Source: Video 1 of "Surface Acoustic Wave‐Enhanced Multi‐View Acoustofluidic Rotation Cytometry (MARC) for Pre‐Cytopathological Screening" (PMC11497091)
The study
The authors built a microfluidic device in which two facing transducers send surface acoustic waves into a liquid-filled channel. The sound field is designed to hold suspended cells in two rows, at two pressure nodes, while streaming of the fluid turns them, so that each cell can be viewed from several angles without contact.

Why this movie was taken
It is the example of the device working on Huh7 cells, a human liver cancer line. The methods describe cells detached, fixed in paraformaldehyde and resuspended; for this test they were unstained, so there is no fluorescent marker or dye and contrast comes from transmitted light only. Top view through an upright microscope with a 20x objective; one panel with black borders, showing two vertical columns of cells with open channel between them. Scale bar 20 µm. No clock is printed; the time between frames and the drive voltage for this movie are not stated.

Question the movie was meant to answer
How do the cells in each column move while the sound field is on, do they keep their positions, and does their appearance change over time?

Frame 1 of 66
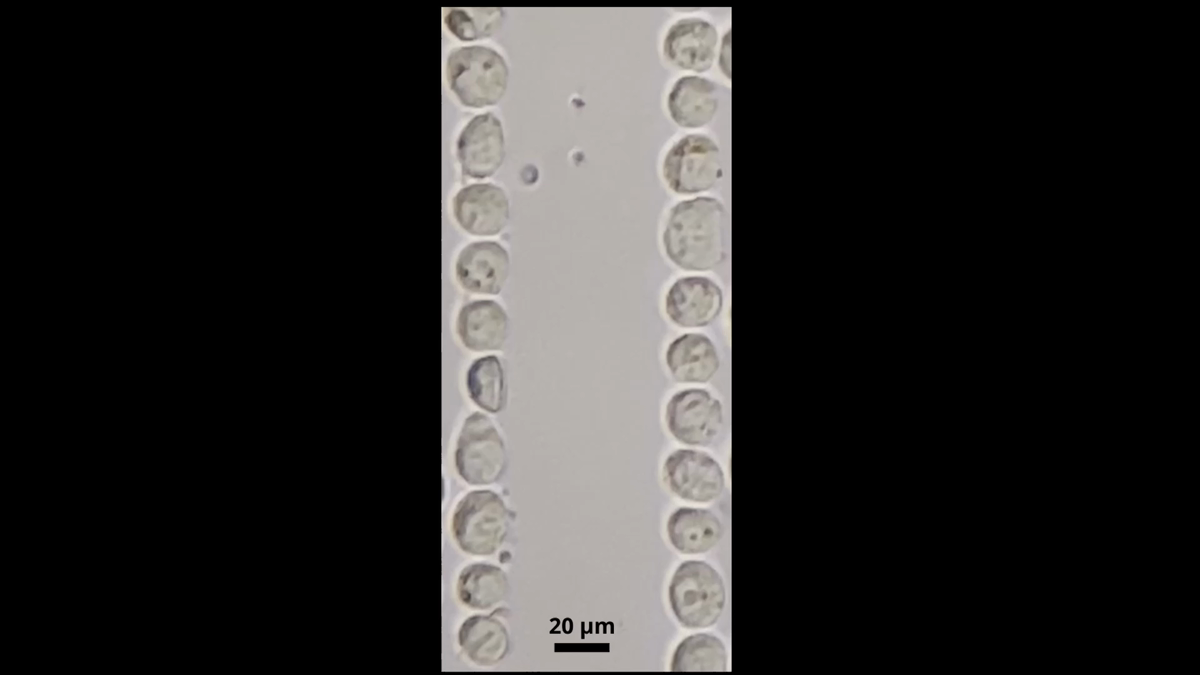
These are Huh7 liver cancer cells, detached and paraformaldehyde-fixed, so they can't crawl, divide or actively change shape. Cross-linking has locked the nucleus and cytoplasm in place, and any motion must come from sound and fluid. The acoustic radiation force should push cells, which are denser and stiffer than the medium, to the pressure nodes, while streaming applies a torque that turns them. The test is whether each cell spins in place and so presents new faces of a fixed interior.

The cells already stand in two single files about 80 µm apart, nearly touching, which fits trapping at two nodes. Most are rounded, as detached epithelial cells become without substrate tension, and roughly 17–25 µm across. Without stain, refractive differences reveal their interior: one cell in the close-up has a smooth pale region holding two dark bodies, probably a nucleus with prominent nucleoli, beside a darker crescent that is probably organelle-rich cytoplasm. That off-centre layout makes a useful rotation marker. One half-moon-shaped cell may be collapsed or damaged, or seen from its narrow side. A few particles of about 5 µm, perhaps cell fragments, lie outside the files; radiation force scales with volume, so streaming drag probably governs them more. One frame can't yet show rotation.

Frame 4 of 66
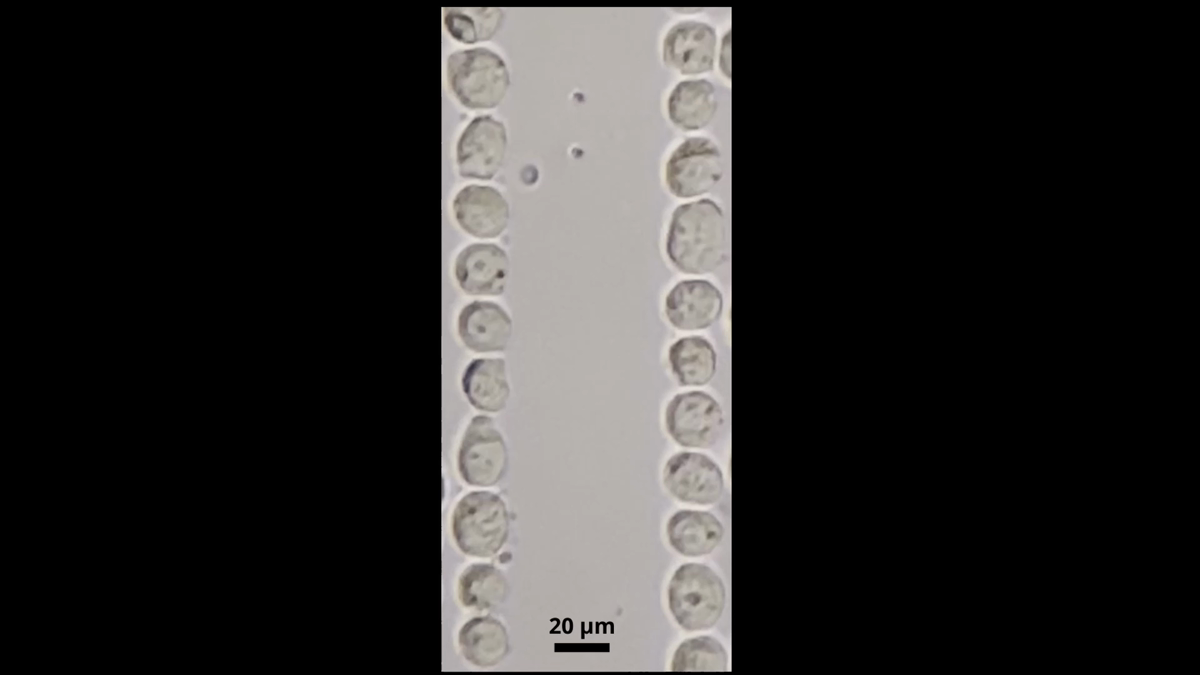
The sound field is now turning the trapped cells about axes lying roughly along their files. The half-moon cell shows it best: its flat face first comes edge-on as a straight border, then tips out of profile, and the cell ends almost round, with its dark crescent confined to the side away from the channel. A fixed cell can't reinflate, so this is probably one rigid, flattened or broken cell seen from a new side; its half-moon outline was partly a matter of viewing angle.

In the cell just above, a dark, probably nucleolar spot sharpens and moves a few micrometres toward the channel, as does a dark body in the next cell up. Streaming torque is the likely cause. Other cells, including several opposite, change less, so rotation is uneven, perhaps because shape or contact with neighbours matters.

The cells hold their places to within about a micrometre. Two small channel particles drift together by about 2 µm along the files, consistent with stronger control by flow, although the larger particle nearby barely moves.

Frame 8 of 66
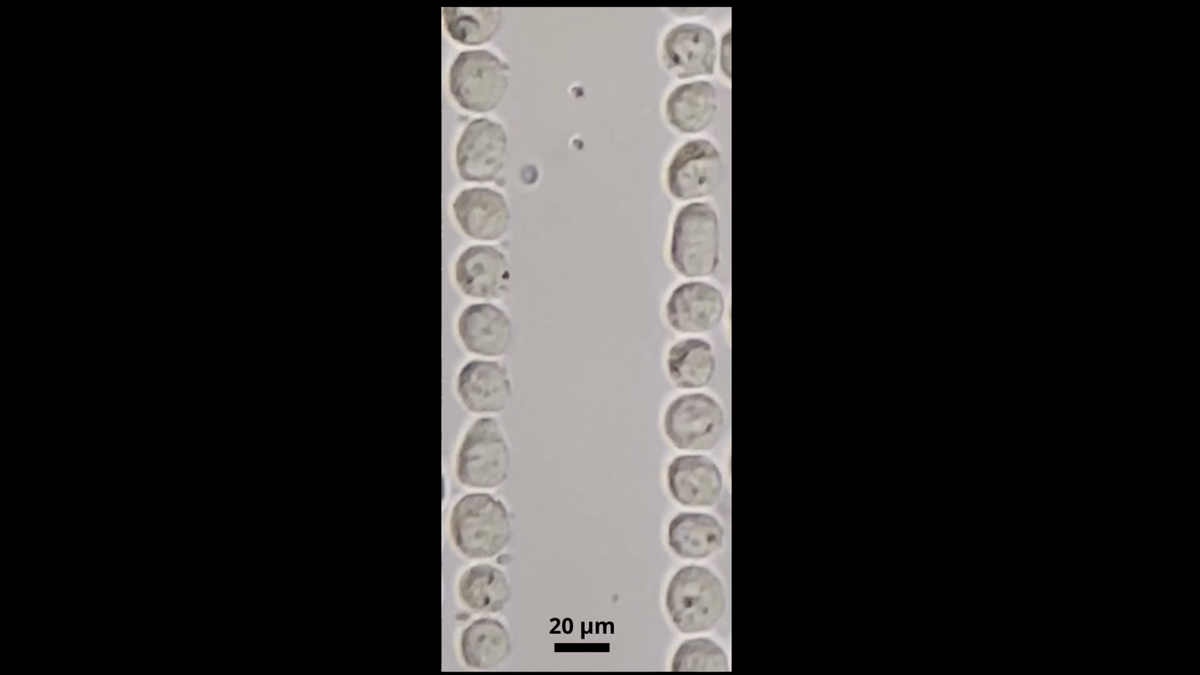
Streaming is still turning the fixed cells about axes along their files, and a large cell now shows how much viewing angle changes apparent size. Opposite the half-moon cell's file, this cell narrows from about 21 to 17 µm but stays about 27 µm long. Its border facing the channel darkens first, then most of the narrowing comes late, as its inner spots give way to lengthwise streaks. It is probably flattened and turning edge-on; squeezing by the sound field is less likely, since its neighbours don't narrow with it.

In the cell above, a dark body, probably a nucleolus, moves about 5 µm from the far edge toward the channel while the dark cytoplasmic cap stays at one end, as expected if the axis passes near the cap. Spots in both files move toward the channel, which would mean mirror-image rotation if they lie at similar depths. The half-moon cell's crescent has now faded.

Both files shift about 1 µm together, while small channel particles drift 2–5 µm the opposite way, so flow carries them separately.

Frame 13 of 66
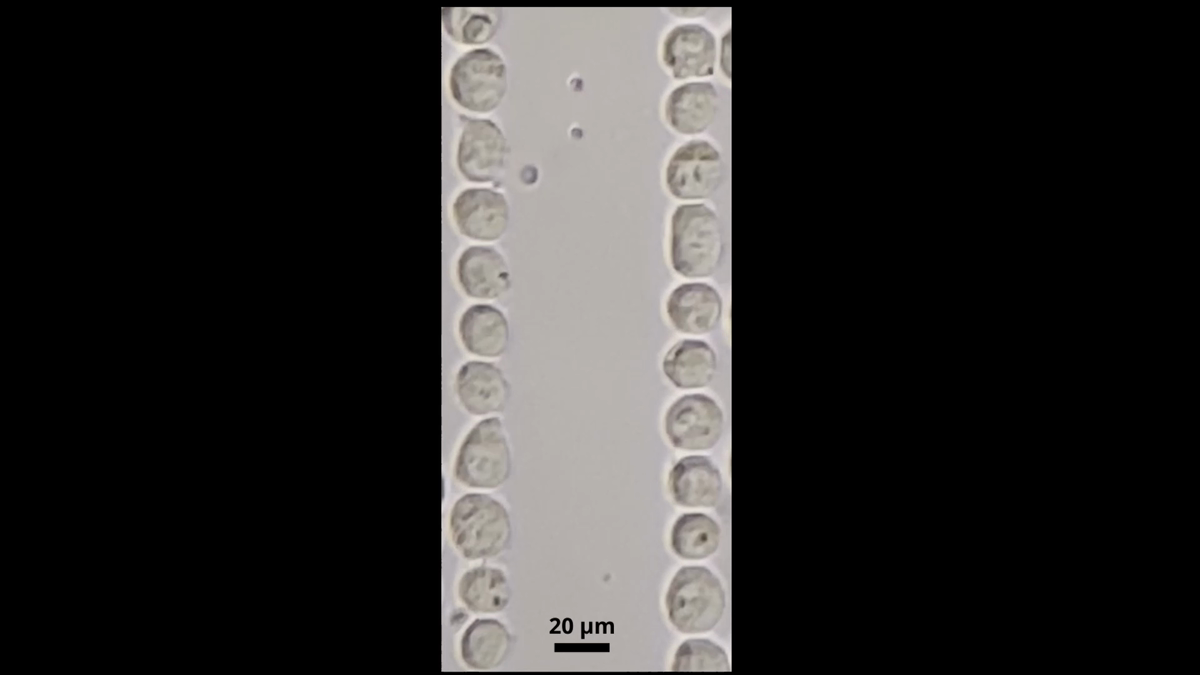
The streaming torque keeps turning the fixed cells, and the large elongated cell now strengthens the case that it is flattened. It narrows slightly further, to about 16 µm, with a sharp straight border as it comes edge-on, then widens to about 19 µm while its length stays near 27 µm. A rigid body turning past edge-on explains this more simply than squeezing.

In the cell above, the dark cap, probably organelle-rich cytoplasm, stays at one end but becomes a straight-edged band as its boundary turns into profile. Two elongated bodies, probably nucleoli, come to lie side by side in the pale region where one spot stood out before.

Dark bodies move 2–3 µm toward the channel in both files, which still fits mirror-image rotation, though their depths are unknown. Further along the elongated cell's file, another cell gains a blunt corner facing the channel, probably a fixed bulge turning into profile.

The cells hold their places to within about a micrometre, while three small channel particles drift about 3–8 µm and the largest stays put.

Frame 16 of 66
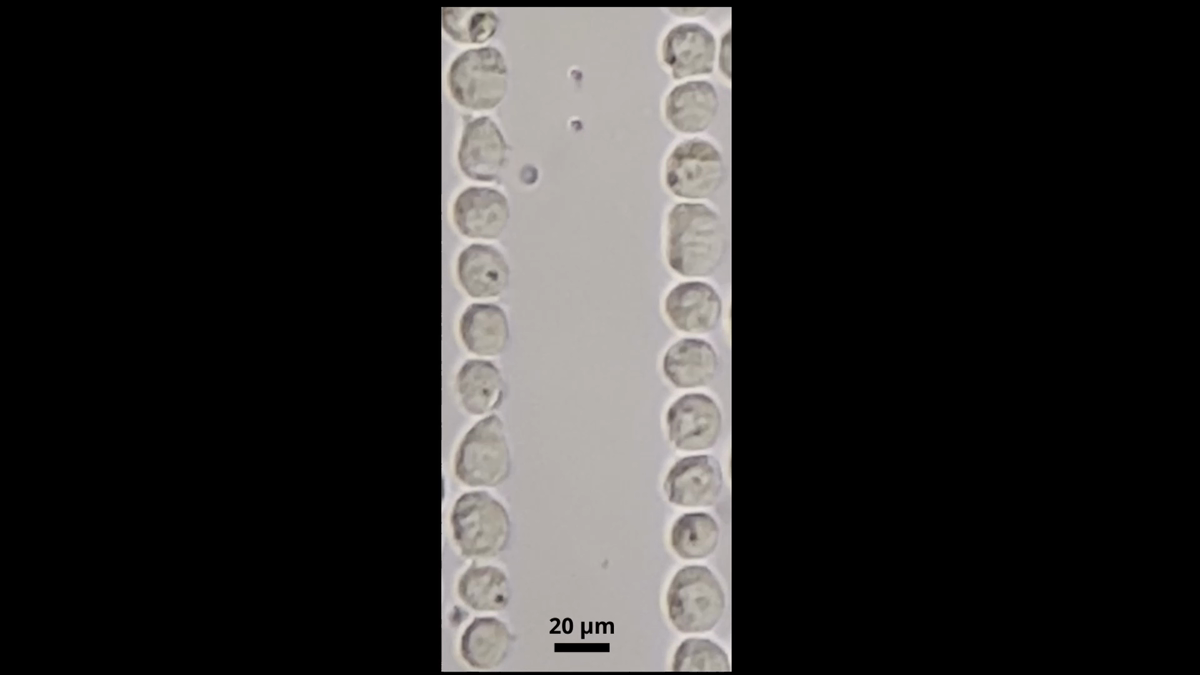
Each cell keeps spinning as a rigid body. In the close-up, the smallest cell's dark, probably nucleolar spot moves steadily about 3.5 µm from the far side past the cell's centre toward the channel, while the round outline hardly changes. If the axis runs through the cell's centre, that means at least roughly 25° of turning.

In the opposite file, a dark body at one cell's channel-facing edge moves back inward by about 4 µm. It has probably rounded the edge and is returning on the other face, though without depth information this can't prove the files' relative sense of rotation.

The elongated cell broadens again to about 21 µm, its original width, with length unchanged, so a rigid flattened cell remains the best reading. The blunt corner on its near neighbour turns out of profile, while the cell above the smallest one shows a new angular edge and a nucleolus-like spot.

The cells hold their places to within a micrometre, as three small particles drift 3–5 µm.

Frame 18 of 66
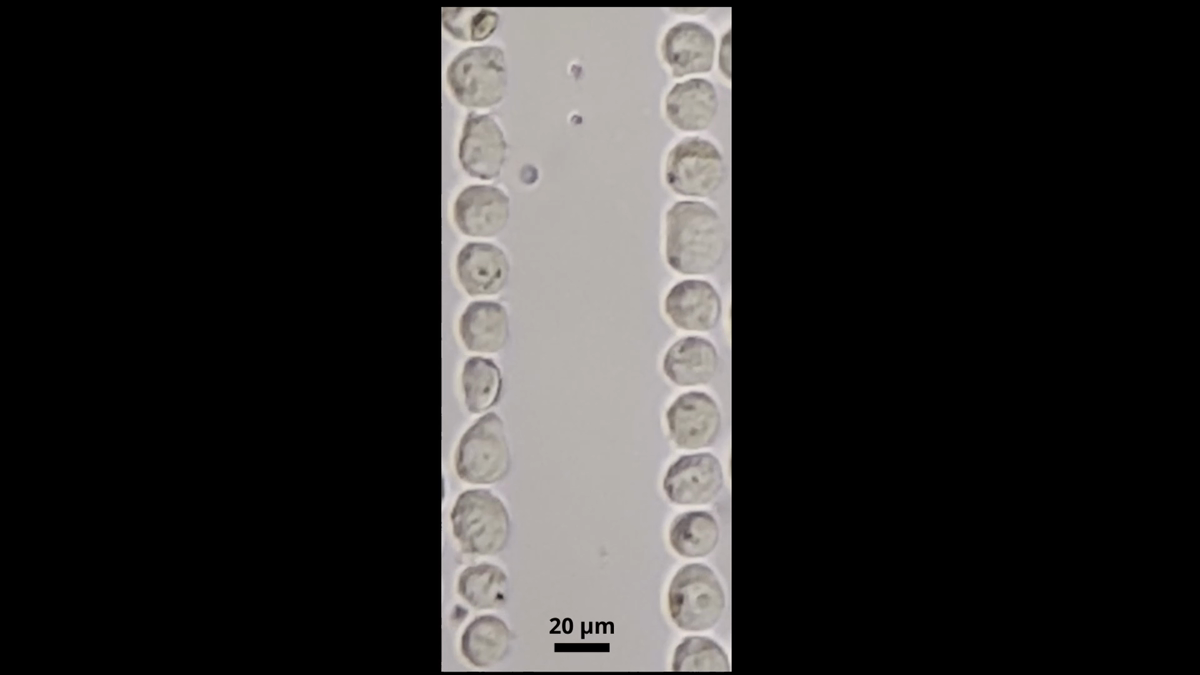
Streaming keeps turning the fixed cells, and one now gives the best evidence yet for rotation of a rigid interior. Two cells above the half-moon cell, a single two-lobed dark body resolves steadily into two, about 6 µm apart, one moving toward the channel and the other away, while the outline stays put. The bodies, nucleoli or dense granules, can't migrate in cross-linked cytoplasm. They most likely lie at different depths, on opposite sides of the axis, and were nearly superimposed in the earlier view. Simple sliding of the cell would have moved both the same way.

The half-moon cell itself narrows steadily from about 18 to 14 µm, while its length stays near 19–20 µm. A bright, dark-edged arc extends along most of its channel-facing border. This edge is curved, where frame 1 showed a straight face, so it is probably the rounded side of the flattened cell turning into profile.

In the opposite file, the smallest cell's spot shifts slightly further toward the channel. The cells again hold their places to within about a micrometre.

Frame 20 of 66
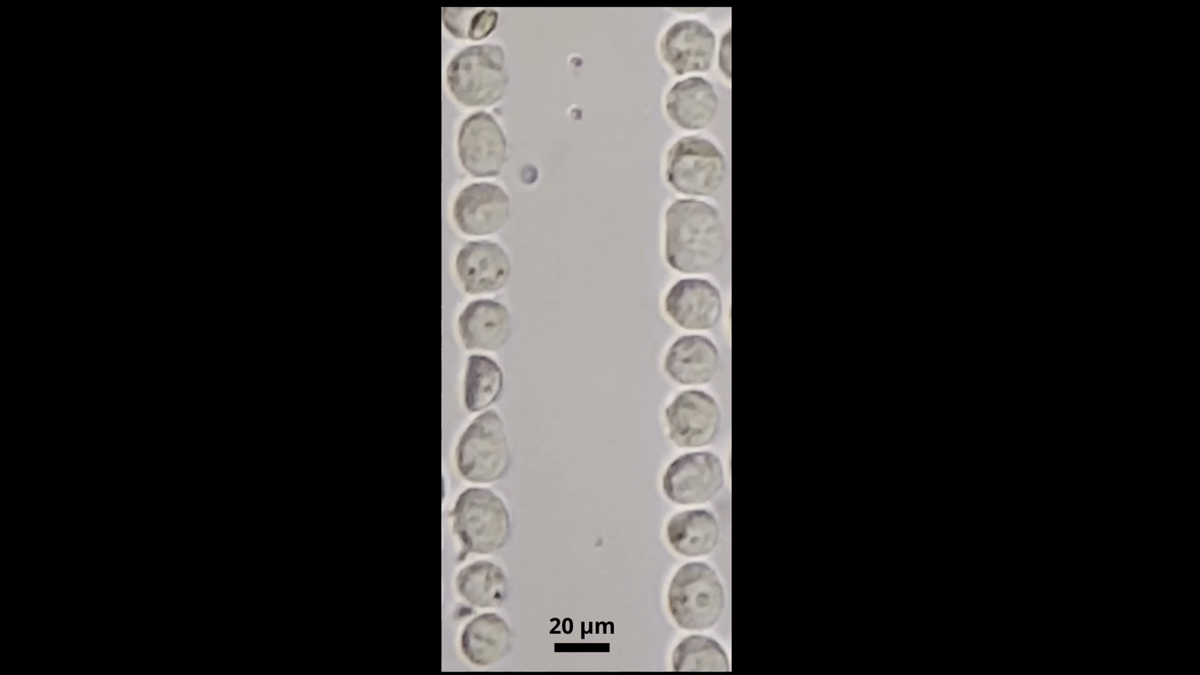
Streaming has turned the half-moon cell until its flat face lies on the side away from the channel, the mirror image of frame 1, when that face lay on the channel side. In a rigid cell spinning one way this marks about a half-turn, so a full turn would take roughly 36 frames. The far border sharpens into a straight flat face with a thin dark band, and the cell is narrowest here, near 13 µm. The band then broadens over about half the cell as the face tips, mirroring what happened on the other side in frames 1–4.

Its neighbours support rotation: a probable nucleolus reappears near the centre of the cell above, and two cells up the paired bodies separate from about 6 to 10 µm. Of that pair, the one near the centre moves about 4 µm, mostly late, while the one near the edge barely shifts, as foreshortening in a turning body predicts.

The cells stay within about a micrometre while three small particles drift 2–4 µm.

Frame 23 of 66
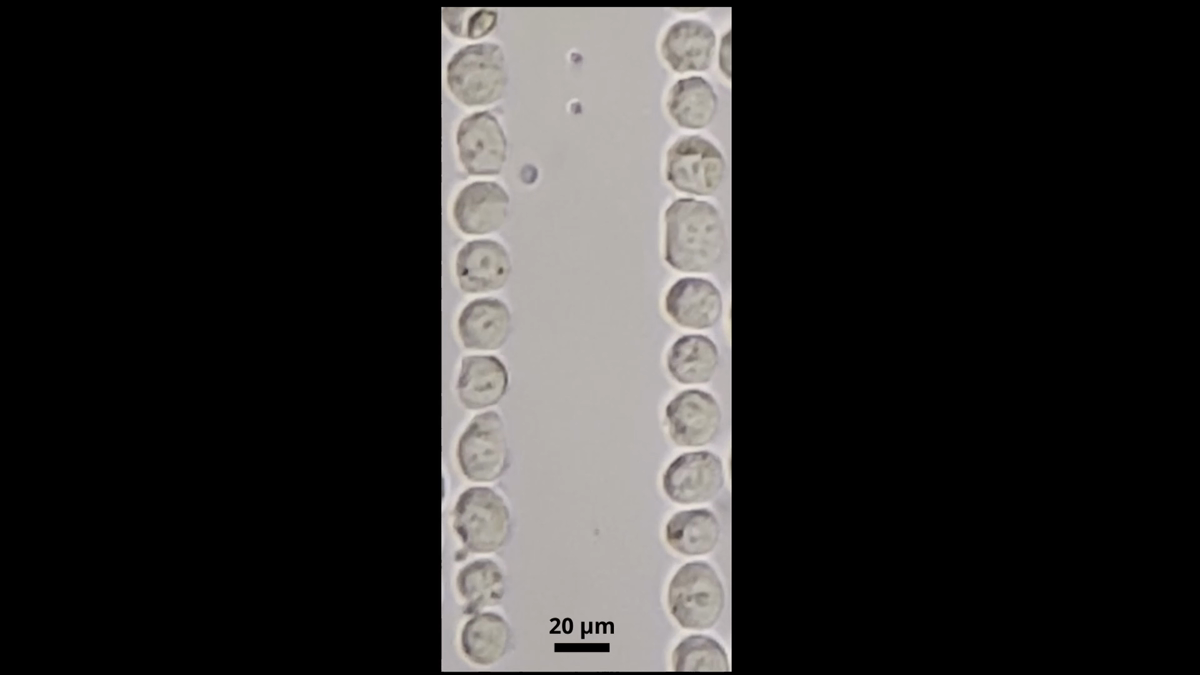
Streaming turns the half-moon cell past edge-on, and its dark flat face drops out of profile. The cell widens steadily from about 14 to 18 µm while its length stays near 20 µm, ending almost round with a dark notch in the border away from the channel. This mirrors much of the sequence near frame 4, as a rigid cell starting the second half of its turn should. The notch is probably a fixed hollow or tear.

In the cell above, the central spot and the off-centre dark cap hardly move. Features near the rotation axis would shift little even in a turning cell, so they are a poor measure of its spin.

One cell further up, the paired bodies separate to about 13 µm, as the one away from the channel moves outward. They flank a pale, probably nuclear region with its own grey spot, so cytoplasmic granules or droplets are likelier than nucleoli.

The cells keep their places while three small particles drift 2–4 µm.

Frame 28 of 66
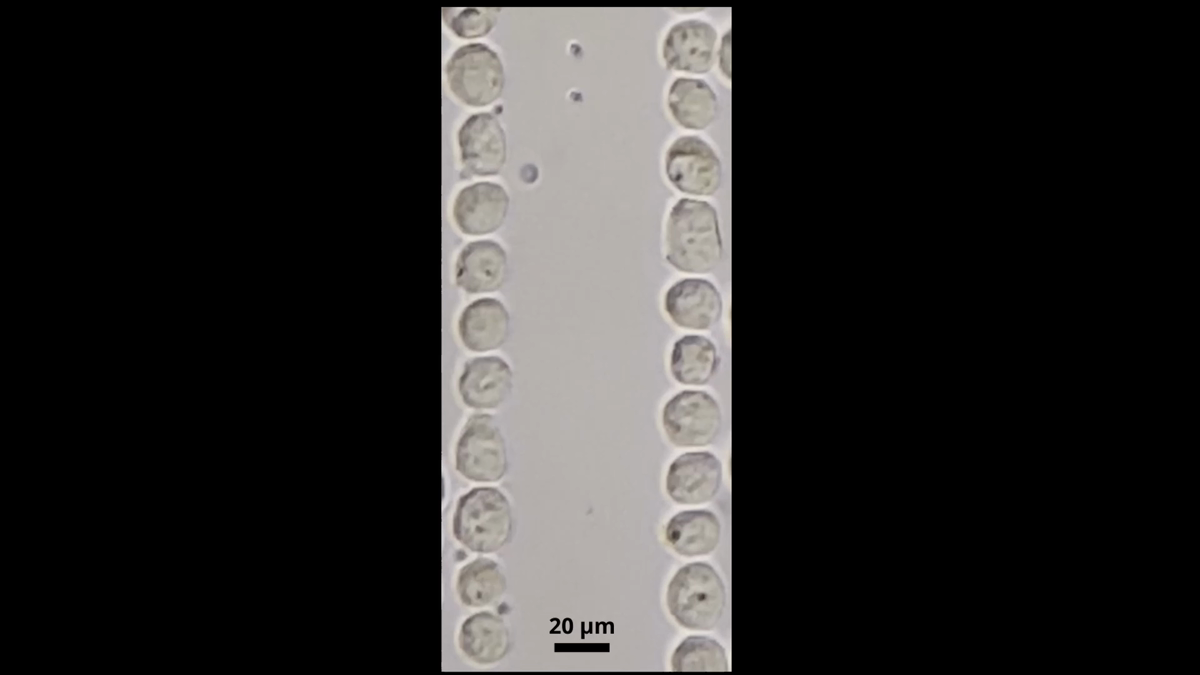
The trapped cells keep rotating, and two neighbours in the half-moon cell's file, beyond the pear-shaped cell, now show both sides of that motion. In the larger, a dark cytoplasmic body comes in from the edge away from the channel and travels about 6–7 µm toward the centre. In the smaller cell beside it, a dark granule moves steadily the other way, about 5 µm from the channel-facing side to near the centre, while the outline stays nearly round.

These need not be opposite spins: the cells are transparent, so the bodies may lie on opposite faces. A small fragment supports this, crossing the gap below the smaller cell by roughly 12 µm toward the channel as the granule moves away from it. It is probably stuck to a turning cell or carried by the same streaming.

Opposite, the elongated cell narrows from about 22 to 20 µm and gains a straight, dark border away from the channel, probably its flat face nearing edge-on again.

The cells hold position while three channel particles drift 3–8 µm.

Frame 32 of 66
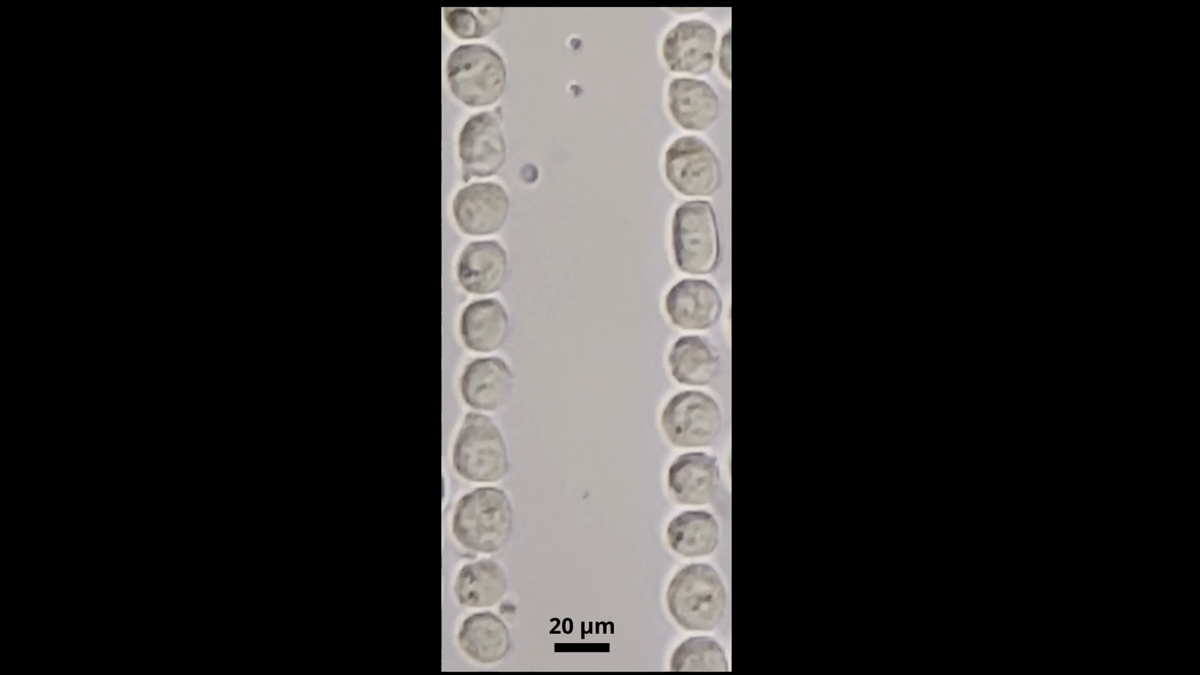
Streaming brings the large elongated cell edge-on again. It narrows from about 20 to 16–17 µm, mostly in one quick step midway, while its length stays near 26–27 µm. A straight, dark border then appears along its channel-facing side opposite the existing one, probably both rims of a flattened cell in profile. The last clear edge-on view, at frames 9–10, came about 22 frames ago, and the cell was broad in between. A flat cell passes edge-on twice per turn, so this is probably a half-turn, making it slower than the half-moon cell.

In the cell above, a dark, probably nucleolar body moves about 4–5 µm from the channel-facing edge inward, then becomes hard to tell from a second spot. The dark cap stays at one end, as expected with the axis near it.

In the opposite file, far from the half-moon cell, a smooth-looking cell shows dark granules that come in from its outer side, probably rotated into view.

The cells hold position while three particles drift 2–6 µm and the largest stays put.

